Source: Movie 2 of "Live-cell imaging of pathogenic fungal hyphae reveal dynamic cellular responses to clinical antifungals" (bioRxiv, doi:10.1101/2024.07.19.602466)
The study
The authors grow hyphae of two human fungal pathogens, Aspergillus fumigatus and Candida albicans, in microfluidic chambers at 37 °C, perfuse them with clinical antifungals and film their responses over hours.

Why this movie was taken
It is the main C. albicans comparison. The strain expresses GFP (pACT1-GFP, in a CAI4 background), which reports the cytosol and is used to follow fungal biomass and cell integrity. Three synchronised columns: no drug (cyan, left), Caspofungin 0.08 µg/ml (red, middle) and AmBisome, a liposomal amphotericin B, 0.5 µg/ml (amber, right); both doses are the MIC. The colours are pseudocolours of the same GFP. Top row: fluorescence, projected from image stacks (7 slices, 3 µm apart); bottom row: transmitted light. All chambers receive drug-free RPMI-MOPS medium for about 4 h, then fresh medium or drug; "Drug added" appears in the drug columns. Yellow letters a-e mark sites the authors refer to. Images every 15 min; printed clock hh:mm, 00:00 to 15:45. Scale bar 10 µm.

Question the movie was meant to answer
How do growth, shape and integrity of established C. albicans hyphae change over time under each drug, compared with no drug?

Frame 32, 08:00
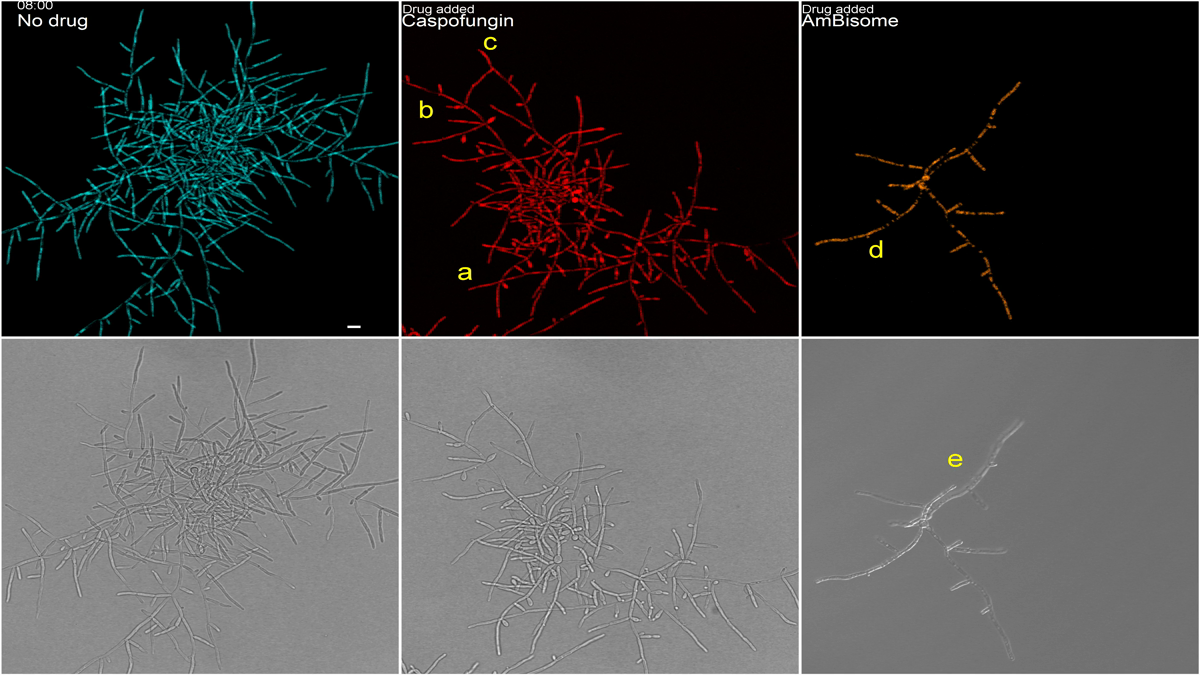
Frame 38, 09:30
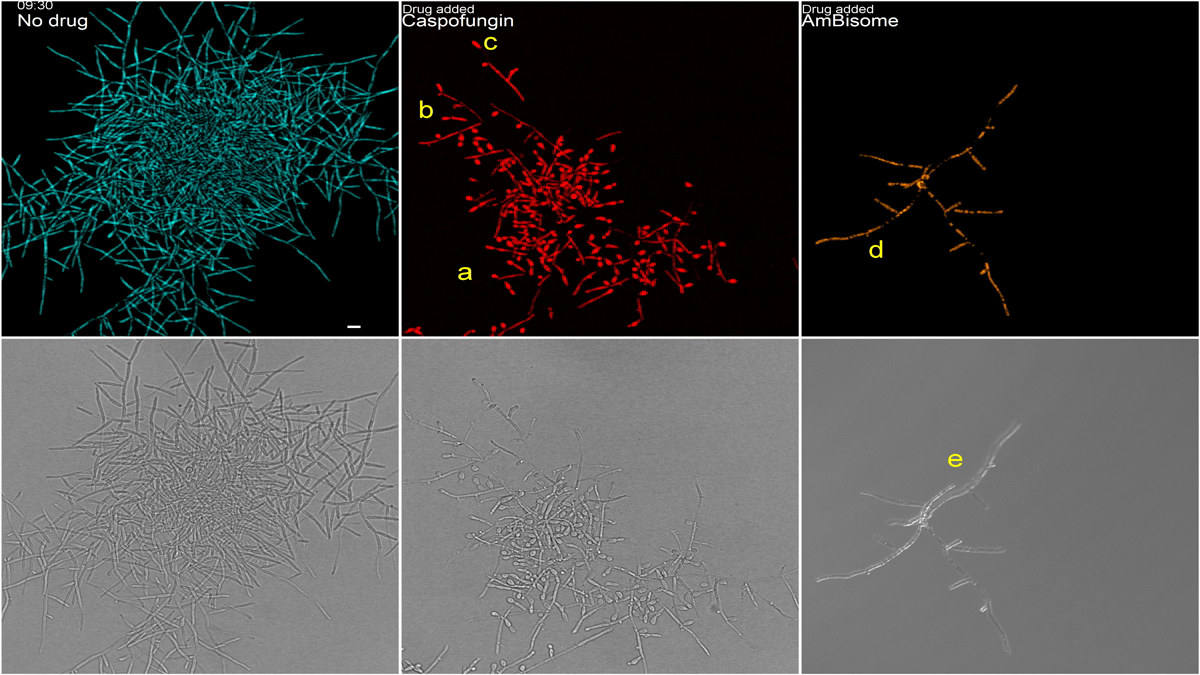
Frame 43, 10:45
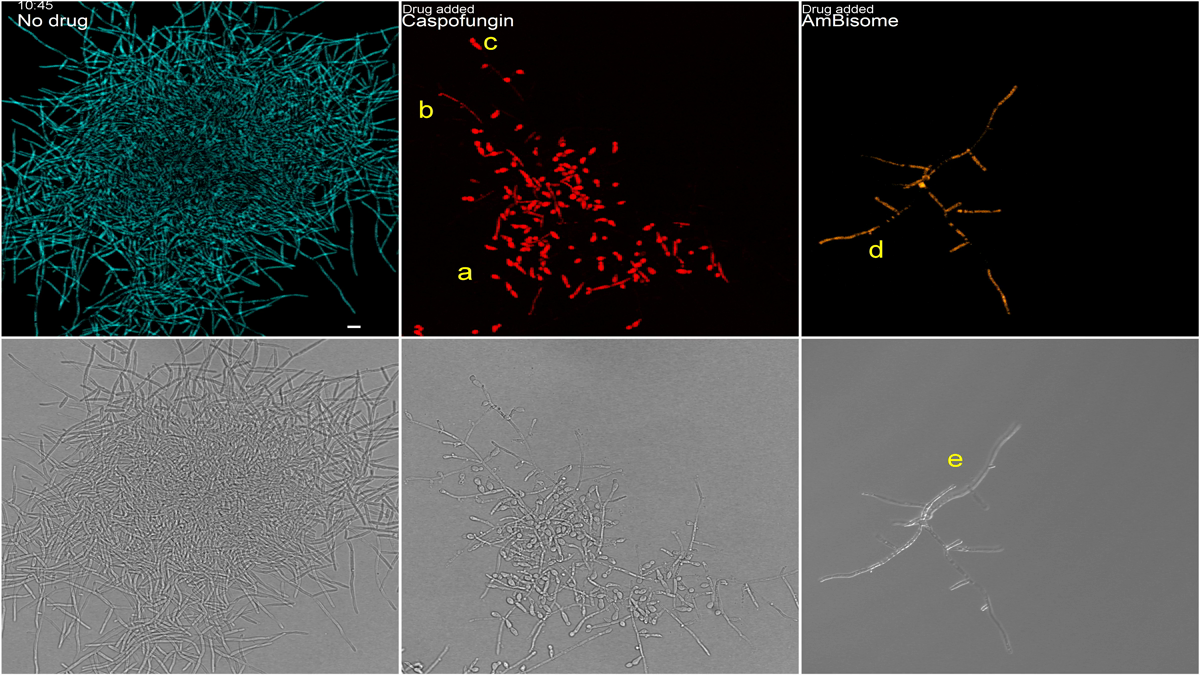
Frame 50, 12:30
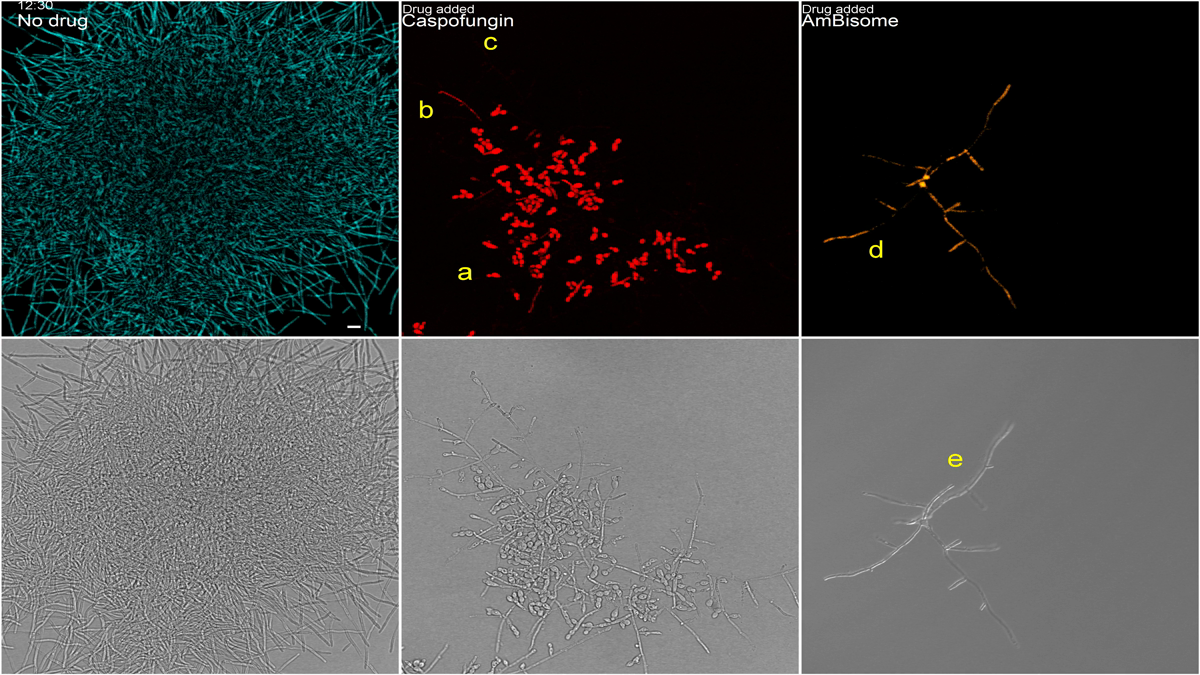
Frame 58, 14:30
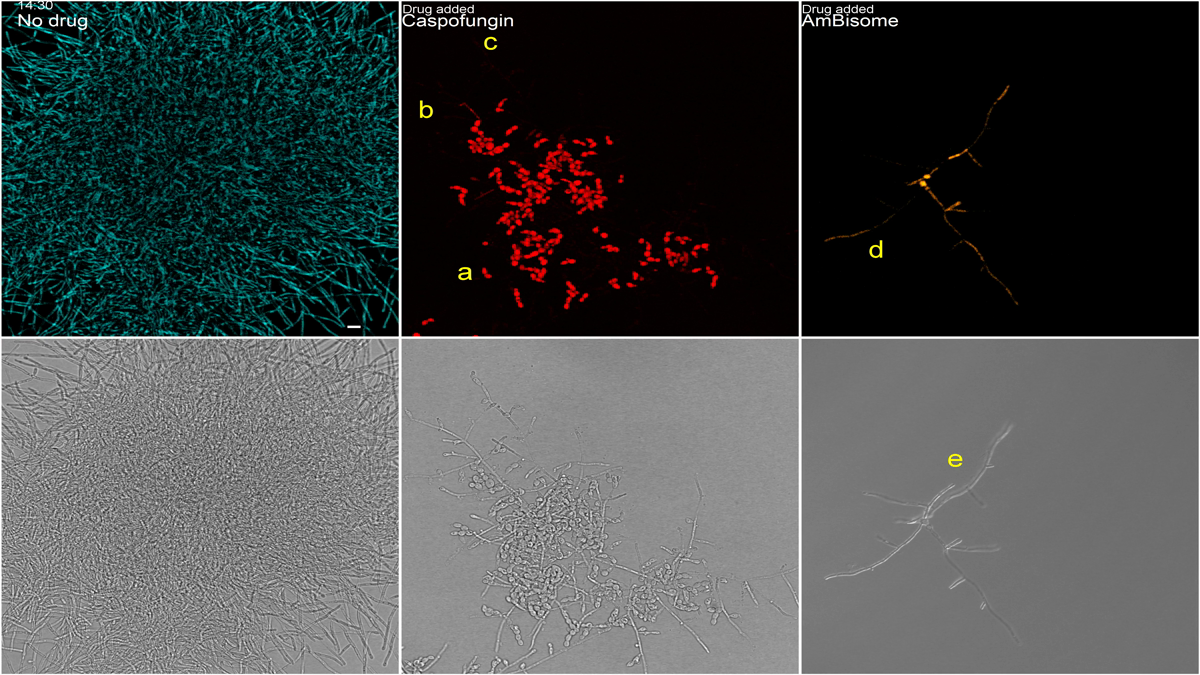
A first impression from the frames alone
Structures built under drug outlive the filaments built before it. Frames show GFP-filled filaments disappearing between about 09:00 and 10:45 while short swollen cells remain as islands, although some bulbs also vanish. The simple expectation is that wall laid down without enough glucan bursts first. Inference: bulbs may carry compensatory chitin, sit behind a fresh septum, contain less vacuole, or carry less stress per unit wall than expected. Old hyphae may fail at branch sites or by continued wall remodelling.

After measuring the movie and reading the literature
Buds outlast filaments; wall age is unresolved
In one caspofungin-treated Candida albicans colony, 47 of 110 short swollen buds but only 9 of 45 thin filament pieces stayed fluorescent over 1.75 hours, yet almost all of the lost filament was itself built under the drug, so whether older wall fails first is not shown.

The title's age claim could not be properly tested: only five tracked objects lay mainly on pre-drug footprint. One of five survived from frame 36, about five of seven from frame 34. The sign flips, so wall age is unresolved. Cause and mechanism are also untested: there is no stain for wall, chitin or septa.

What is seen is simpler. Candida albicans filaments under caspofungin kept growing for about four hours, then lost cytoplasmic GFP compartment by compartment; by 10:45 mostly short swollen cells remained. Lit area halved from frame 33 to 43. Following objects from frame 36 to 43, 47 of 110 compact bulbs stayed lit against 9 of 45 thin segments (p=0.0095; periphery p=0.025). The difference remains after grouping by first-lit time (odds ratio about 2.7, my arithmetic). Bulbs stay bright beside emptied parents, so they are cut off from them; a septum is inferred.

Several results weaken this. 63 of 110 bulbs also went dark. The method favours wide objects even without drug (97% v 80%), and AmBisome showed no such bias but in only 17 and 16 objects. Correcting crudely leaves 44% against 25%. Pixel-wise width gaps appear in both controls, so they are not evidence. It is one colony, and neighbouring objects are not independent.

Age is confounded and contradictory. Only 5.2% of the area lost was pre-drug footprint, and over half first lit at frame 30 or later. The reader's contrast, old filaments against new bulbs, is therefore mostly one between two structures built under drug. By points, thin pre-drug wall survived no worse than late filament (0.41 v 0.20), but the interval includes zero and crowding helps old wall. By objects, those first lit at frames 34-37 did best, 27 of 48 against about 28 of 103. Recency could explain part of the bulb advantage.

The late window has a further fault. Movie S5, the washout movie, is this same recording, matching frames 44-63 at r about 0.98, and reads 'Fresh RPMI added' from 11:00. Movie 2 still says 'Drug added'. Persistence after 11:00 is not shown to be survival under continuous caspofungin.

The paper already reports mass hyphal lysis, the switch to budding, and buds that grow but can still lyse; the journal version says filaments burst leaving only budding yeast. Figures 2 and 3 do not plot survival by age or shape. Colony S4 looks similar but its objects were not counted. What remains new is a modest count in one colony; the age reading is unsupported.

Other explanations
(1) Pre-drug wall really is weaker: about 12%. For: 1/5 pre-drug objects alive from f36, thin pre-drug 0/2 and f17-24 0/5. Against: about 5/7 from f34; points of pre-drug footprint do no worse.
(2) Wall built longest under drug bursts first: about 13%. For: thin point survival falls 0.41 to 0.20 from f1-16 to f30-33. Against: interval includes zero, trend vanishes at threshold 90, crowding inflates old wall, newest objects do best.
(3) Recency alone (newborn cells have had less time to fail): serious, about 15% as sole cause. For: 27/48 v 28/103. Against: bulb advantage remains after stratifying by first-lit time (odds ratio about 2.7, hand arithmetic).
(4) Measurement bias for wide bright objects: certainly contributes (no-drug 97% v 80%). Not enough alone on the crude correction, and by eye bulbs sit fully bright beside ghosts.
(5) Compensatory chitin: literature candidate (PMC2271054), untested here.
(6) Replacement: islands after f44 are partly descendants; area regrows about 0.16 per h in f54-63.
(7) Washout at or before 11:00 may favour late persistence; cannot explain f33-43.

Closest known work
Nearest: PMC12884456 (journal version of the source, passages opened). Same: all filaments eventually burst, leaving only budding yeast; 2.5-4.5 h (mean 3.4 h) from first tip lysis until yeast dominate viable cells. Left as new: only a per-object bulb v thin survival count in one colony, and the finding that most lost filament was built under drug.
PMC4557417 (passages opened): near-MIC caspofungin lyses C. albicans hyphal tips; chs2 chs8 loss changes the pattern of death. No bud-v-filament survival in passages read.
PMC2271054 (passages opened): caspofungin-induced chitin and salvage septa rescue C. albicans. Candidate mechanism only.
PMC11482207 (passages opened): swollen hyphal compartments resist loss of viability in macrophages. Same form-survival link, different stress.
PMC13321839 (search abstract only): chitin synthesis and echinocandin tip lysis in A. fumigatus.

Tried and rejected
Point-wise width survival as proof: rejected, same wide>thin gap in no-drug (+0.12) and AmBisome (+0.28) against +0.23 in caspofungin. Logistic model of width, birth, intensity, density: birth coefficient -0.08 to +0.04, points not independent. Age ordering from points (older survives better): not kept, because objects first lit f34-37 survive best. S4 points: wide 0.72-0.80 v thin 0.38-0.49 at threshold 20, earlier-lit area survives as well or better there, but at threshold 30 one small early cohort falls to 0.43 v 0.63; blurred, dense and brightening, with the same width bias, so supporting at most. S5 as a repeat: rejected, same recording. First S5 registration gave r 0.33-0.39 because Movie 2 is stretched; corrected aspect gave 0.98, flipped control 0.09. No-drug displaced-object null: uninformative, 92-98% lit by chance. Not run: lineage tracking, S4 object count, formal test of the bias-corrected gap.

